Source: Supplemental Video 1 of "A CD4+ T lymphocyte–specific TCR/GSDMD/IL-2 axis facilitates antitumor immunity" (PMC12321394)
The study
The authors use knockout mice, tumour models and cultured T cells to ask what GSDMD does in immune cells. GSDMD is a protein that, once cut, can form pores in cell membranes; it is best known for its part in pyroptosis, a lytic form of cell death.

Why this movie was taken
It follows the morphology of activated wild-type cells; a companion movie shows Gsdmd knockout cells. CD4+ T cells were isolated from wild-type mice, activated in vitro with anti-CD3/CD28 for 24 h, then filmed continuously on a live-cell microscope. The identification rests on the video number and the text; no genotype is printed in the frames. Single greyscale transmitted-light panel, with no fluorescent marker described. The methods give 2 h of filming; the printed clock runs from 0 to 2 h 26 min 40 s. No scale bar is visible in the frames seen.

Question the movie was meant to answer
What happens to the shape, size and membrane integrity of activated CD4+ T cells over this period, and do any show signs of cell death?

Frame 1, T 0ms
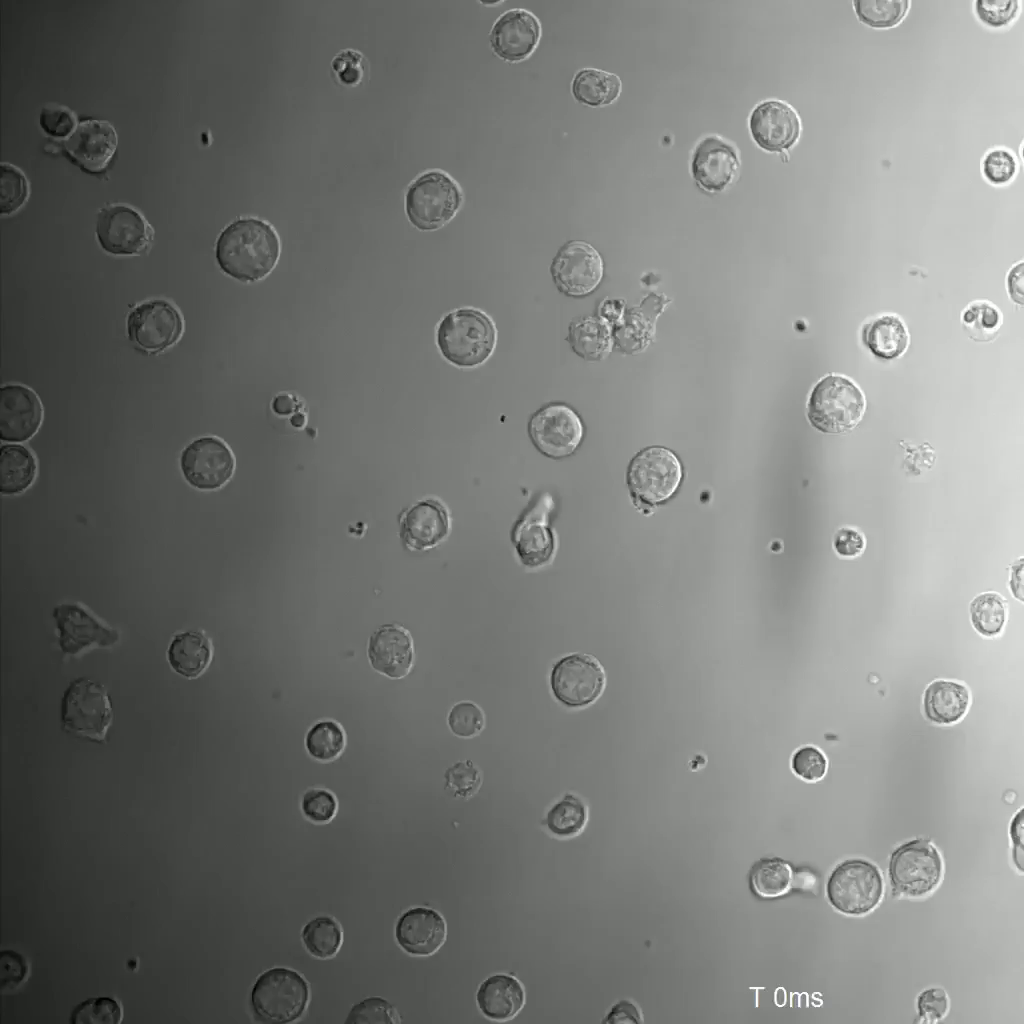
These are CD4+ T cells one day into activation. Anti-CD3 and anti-CD28 stand in for antigen and costimulation, and they drive a small resting lymphocyte to raise its metabolism, make protein and membrane, and grow into a blast before dividing. The population is caught partway through. Many cells are large, round blasts with a smooth, sharp outline and a textured interior, while others are only about half to three-quarters as wide and are probably less activated, or shrinking. A few cells are polarized: one trails a blunt, tail-like extension, probably a uropod built by actomyosin, and two toward one edge of the field are angular and spread.

Death is already present before filming. At least three pale, rounded cells hold dense globules, two with a faint envelope around them, suggesting condensed, fragmented chromatin, and clusters of small dark spheres resemble apoptotic bodies. A small dark-spotted body, probably another fragment, sits wedged between two clustered cells. A few granular, low-contrast remnants look like cells that have lost their contents. Some death is common in activated T-cell cultures, and these corpses do not reveal their route.

The experiment asks whether wild-type cells, which can make GSDMD, keep their membranes intact. Cleaved GSDMD can open pores, letting ions and water in, so lytic cells swell and lose contrast, whereas apoptotic cells shrink and bleb. Without a dye, permeability must be inferred from shape and refractility.

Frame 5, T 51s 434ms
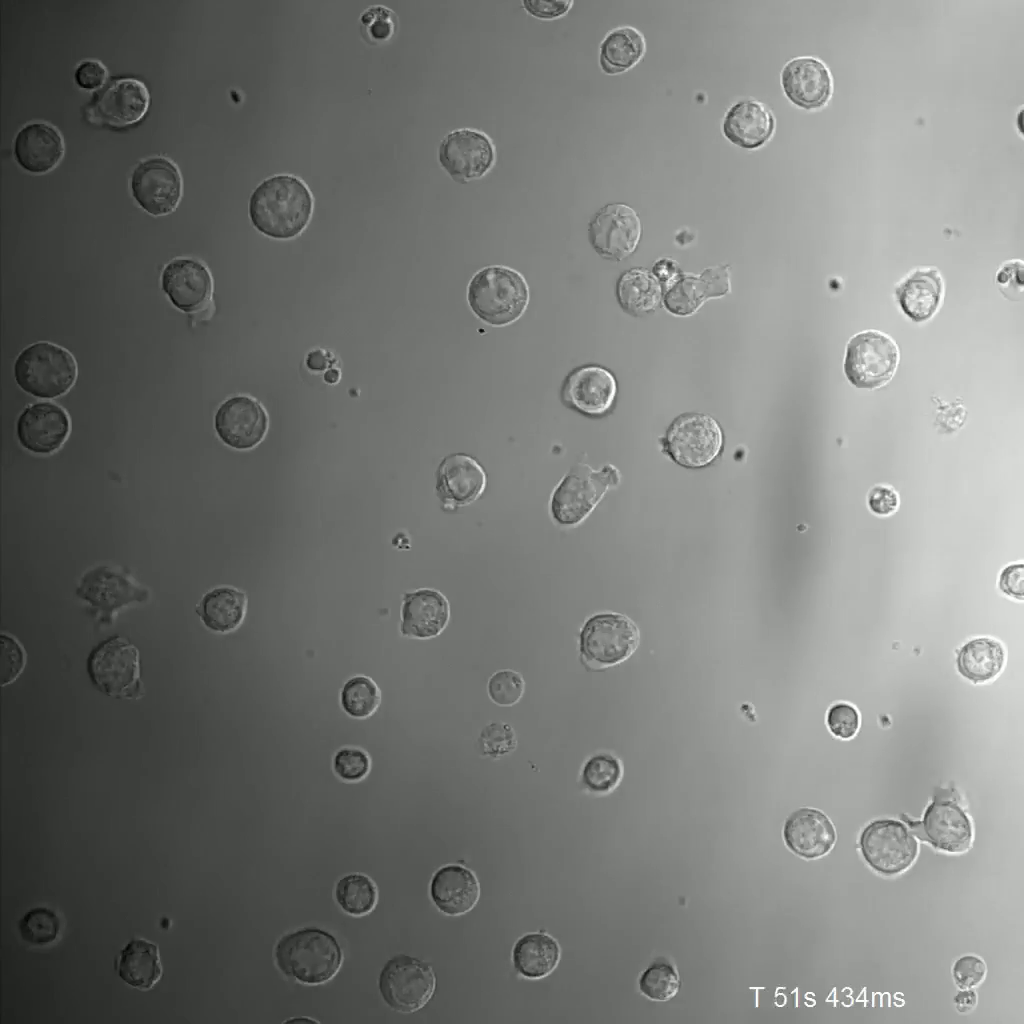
The living blasts are actively remodelling their cortex within seconds, which points to working actomyosin and membranes that still hold their contents. The tailed cell draws its extension down to a short stub by about 28 s, then elongates into a broad body with a knobbed tip. One clustered cell smooths and pushes out a wide sheet. In the pair of large blasts, one forms a narrow contact with its neighbour and a ruffled protrusion on its far side, while the small cell beside them withdraws its pale protrusion and rounds up.

Actin polymerization and myosin contraction probably drive these cycles; unlike lytic ballooning, they reverse. The whole field shifts together, so this shared displacement is not migration. The uropod label now looks too firm, since the tail is so changeable.

The two-globule corpse and granular remnant stay essentially unchanged, and I see no new death.

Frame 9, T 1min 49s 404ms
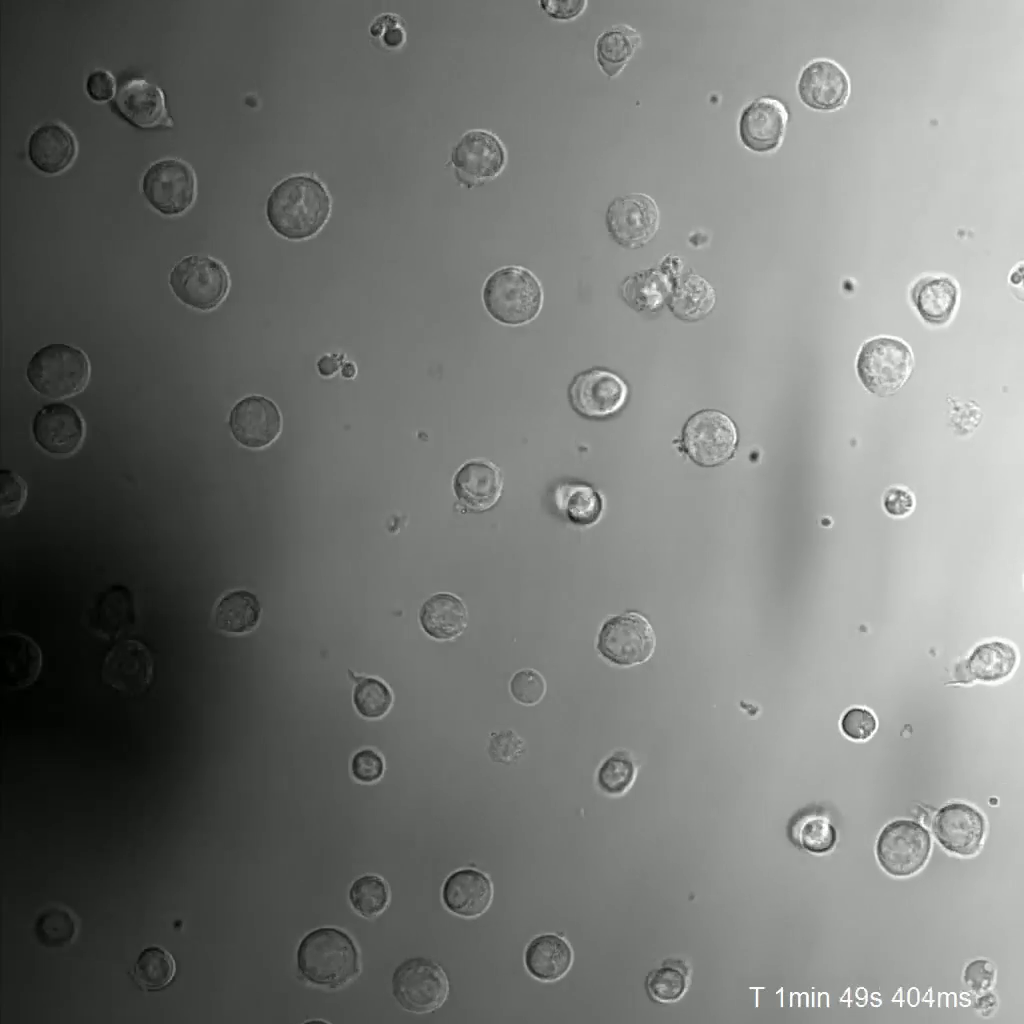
The blasts keep cycling between extension and retraction, and whole protrusions now form and vanish in under a minute. One large blast in the lower centre is round at first, has a tapered tail by 1 min 26 s, and is nearly round again by 1 min 49 s. The clustered cell has withdrawn its wide sheet, while a small cell sends out a thin process and a blast near the edge extends a trailing, threadlike tail. Such quick recovery fits local actin growth or pressure-driven bulging followed by myosin contraction, and argues against lytic swelling.

The central tailed cell and the blast beside the large pair both shorten into compact, highly refractile forms with a bright lobe. They have probably contracted or tipped out of the focal plane; early death cannot be excluded, so their recovery matters.

Cells fading at one side lie under a passing shadow, so their lost contrast is not leakage. The granular remnants persist unchanged, and I see no clear new lysis.

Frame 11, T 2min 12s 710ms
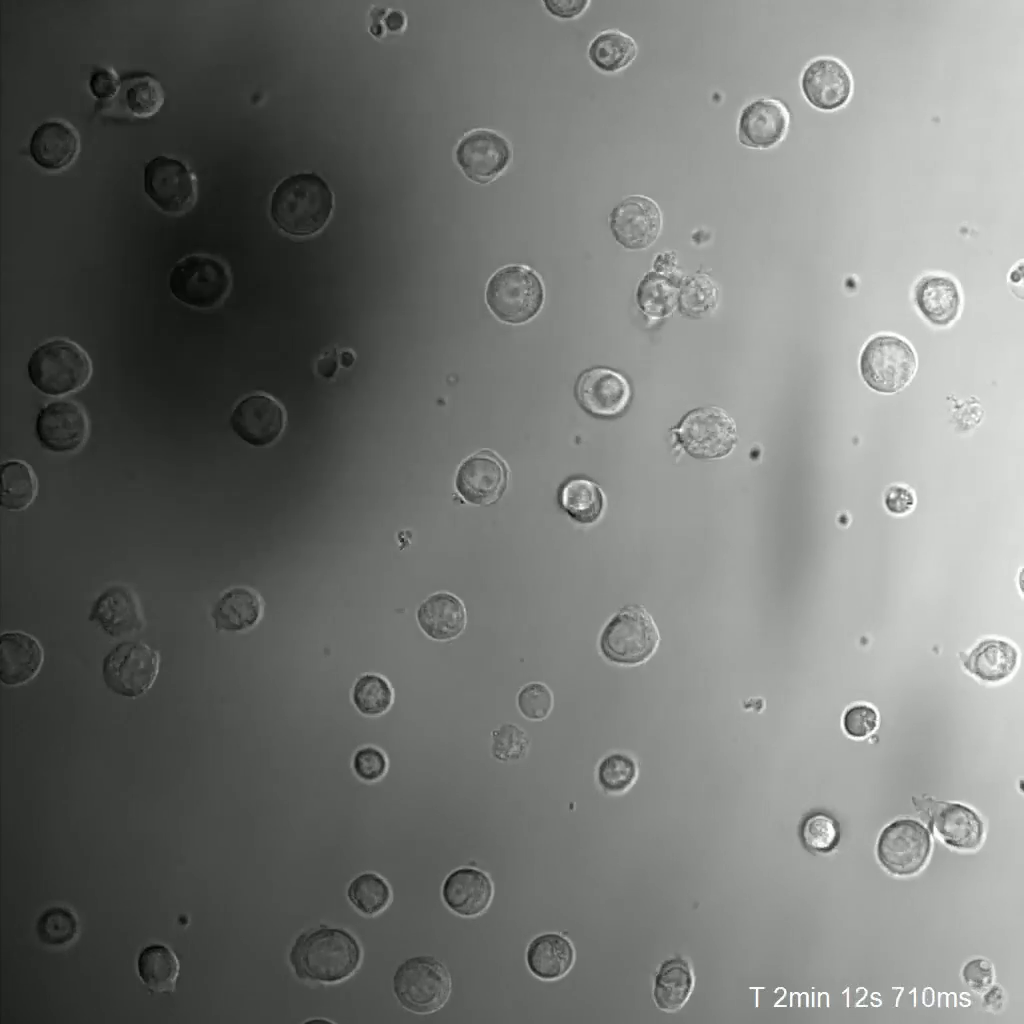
The blasts keep recycling their cortex, and different cells are at different phases, so each seems to run its own cycle rather than answer a shared cue. The small cell has fully withdrawn its thin process, the blast near the edge has drawn its threadlike tail into a short point, and the tailed cell touching a small dark sphere has rounded up. Meanwhile a blast right of centre broadens as the small tuft it has carried since the start enlarges, and one of the large pair extends its ruffle further. Local actin assembly and myosin contraction probably still drive both directions.

Two cells that had faded under the shadow are visible again with textured interiors and definite edges, supporting the view that they had not leaked.

The two compact, refractile cells have not re-extended. Their bright lobes now lie over or within rounded bodies, which fits contraction or tilting, but early death remains possible. The granular remnants persist, and I see no clear new lysis.

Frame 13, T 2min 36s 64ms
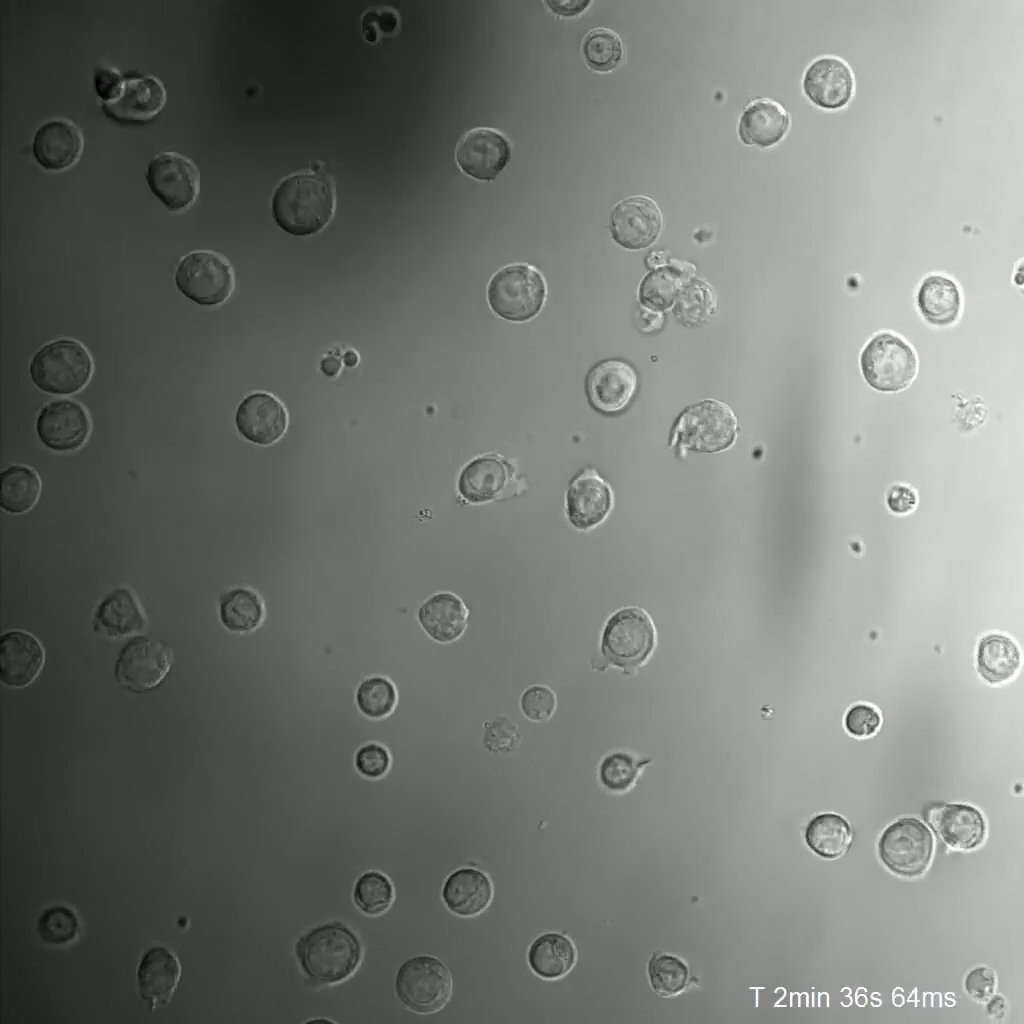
The two compact, refractile cells have recovered, which makes early death unlikely for them. The central one has lengthened again into a textured oval with a small cap at one end. The one beside the large pair has lost its bright core and spread into a broader round cell with a clear edge. Their earlier look was probably contraction or tilting, because a lysed cell would not regain its form and contrast within 25 s.

Elsewhere, protrusion sites switch on and off cell by cell. The blast touching the small dark particle throws out a thin, ragged sheet on its opposite side, and a second small cell, nearer the large pair than the one that extended earlier, sends out a thin process of its own. The blast near the edge has rounded up. This repetition fits renewed actin growth or pressure-driven bulging, followed by contraction.

Two small bodies now flank the cluster. The upper one is the dark-spotted body that has been wedged there since the start, so it is probably an apoptotic fragment rather than a bleb. The lower one has slid out from beneath a cell since about 2 min 12 s; it may be a bleb, so whether it retracts matters.

The granular remnants persist, and I see no new lysis.

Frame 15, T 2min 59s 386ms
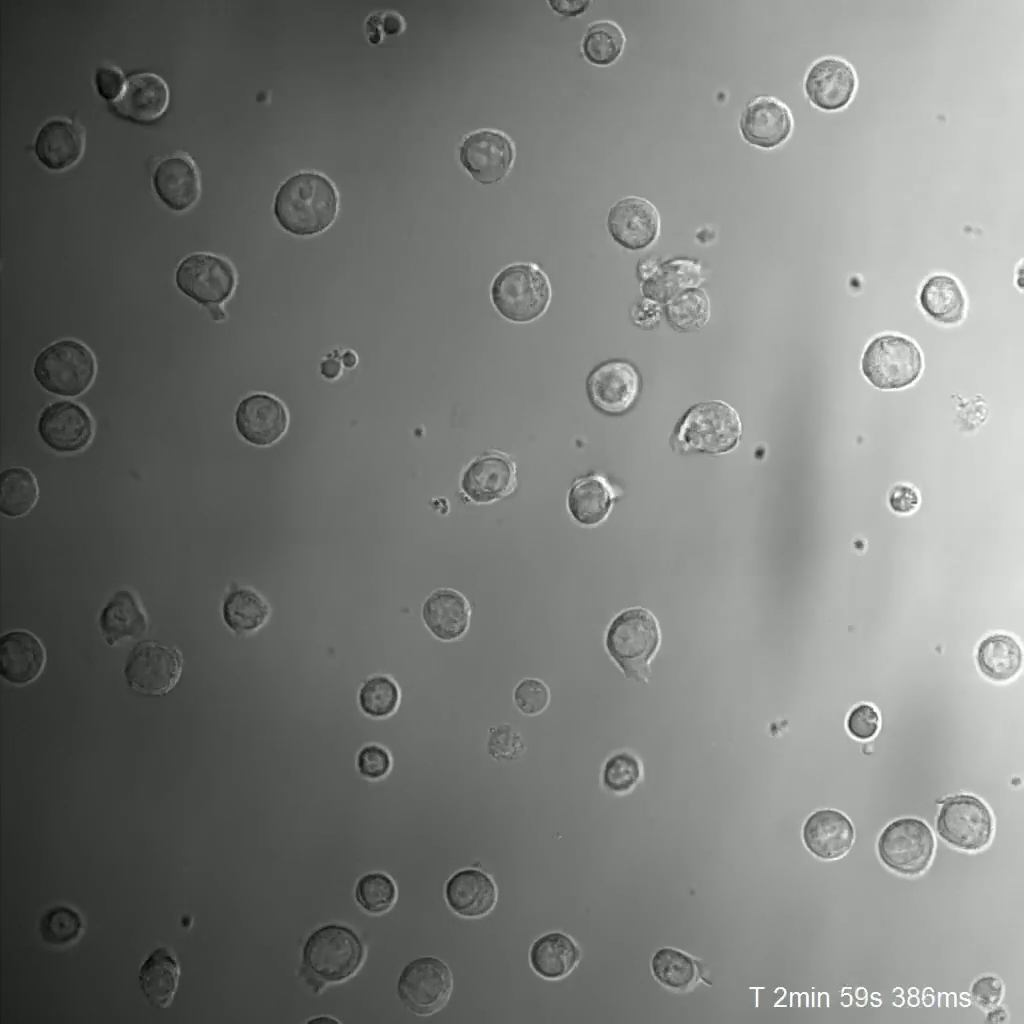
The blasts keep trading protrusions for smooth outlines, and a cell that had looked quiet now joins in. A round blast near the upper left pushes out a short, blunt stub within 23 s. The blast with two small ruffles at its base now has a single tapered tail, suggesting that its scattered protrusive sites have merged or that one has won out. In contrast, the ragged sheet has shrunk to a narrow rim, the second small cell has pulled in its process, and the right-hand cell of the large pair has rounded up with one thin spike left. Local actin assembly or pressure-driven bulging, then myosin contraction, still fits.

In the cluster, one cell spreads into an angular sheet while its neighbour rounds up with a clear edge. The lower flanking lobe persists and looks granular, so it may be a small dying cell or debris rather than a reversible bleb.

With the shadow lifting, the upper-left blasts show textured interiors and sharp borders. The remnants persist, and I see no new lysis.

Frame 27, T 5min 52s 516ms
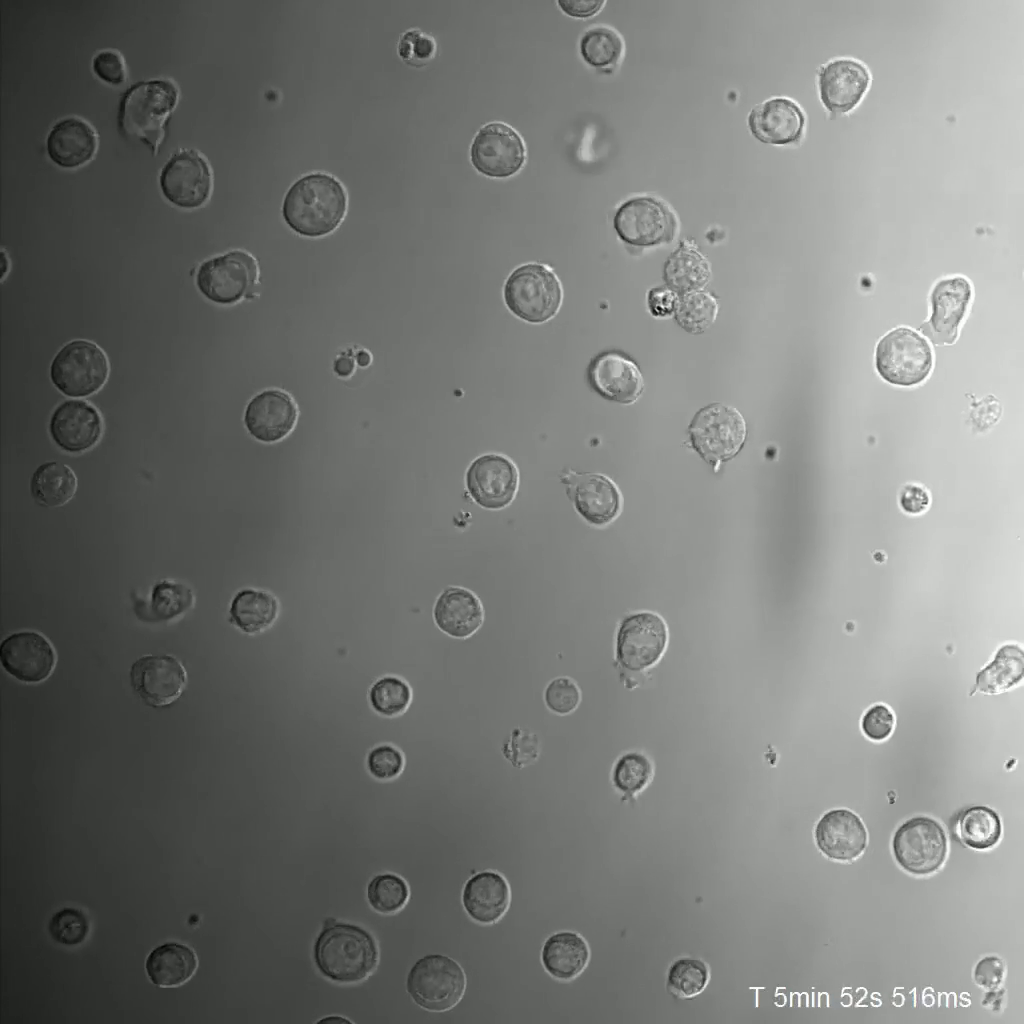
The blasts stay motile over these three minutes, and their protrusive polarity is mostly short-lived. The central blast with a ruffle on one flank smooths off, stays round, then grows a ragged tuft on nearly the opposite side by 5 min 52 s; it has repolarized or rotated. At the right edge, one round blast elongates into a pear shape with a narrow process reaching its neighbour, while another gains a pointed tail. Such forms probably need actin assembly and myosin contraction, so these cells remain energized.

In the cluster, the granular flanking lobe is a compact, dark-spotted sphere by about 3 min 34 s and stays so, supporting a small dying cell or apoptotic fragment over a bleb. Because it first emerged blurred from beneath a cell, its sharpening may be focus and not condensation, so I cannot say it died here. Its two partners and the large blast below have rounded and become coarsely granular with weak edges. Leakage cannot be excluded, but a fresh spike on the large blast suggests it is alive.

The right-hand cell of the large pair is again compact and refractile. I see no clear bursting.

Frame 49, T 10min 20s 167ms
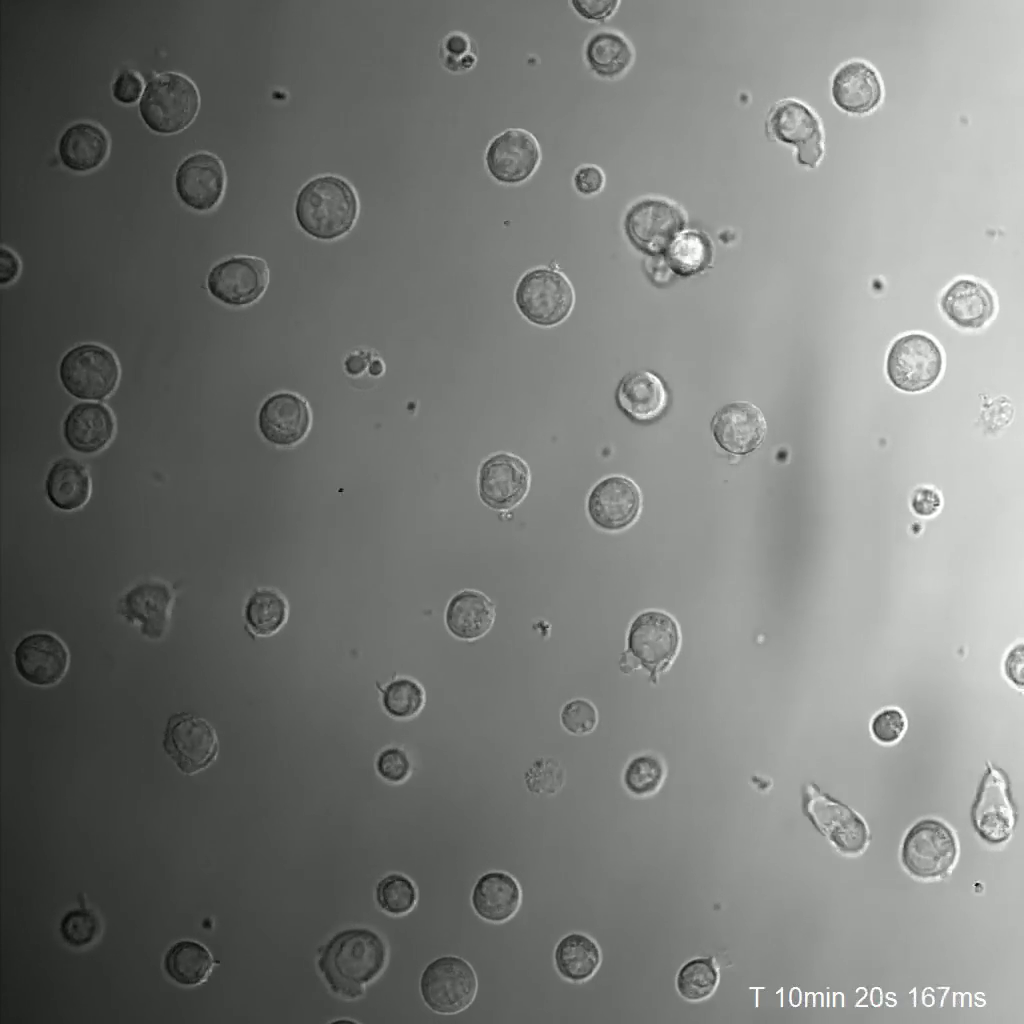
The living blasts clear up several earlier doubts. In the cluster, both coarsely granular cells push out processes by about 7 min 11 s, and the large granular blast below withdraws its spike and shows a crisp, smooth rim. My concern about leakage there is therefore weakened. From about 7 min 55 s the clustered cells pile onto one another, leaving one bright sphere over the dark-spotted body. The brightness is probably from stacking above the focal plane, but the sphere's fate is unresolved.

The refractile cell beside the large blast has again recovered, elongating into a tapered pear shape, and the round cell on the other side has become a long body with a knobbed tip. The central tufted blast moves its protrusion around its margin, briefly forms a broad tail, then rounds smoothly, so its polarity is unstable. One ruffled cell at lower left moves about a diameter beyond the common drift, suggesting real crawling, though loose rolling is possible.

The granular remnant persists, and I see no clear bursting.

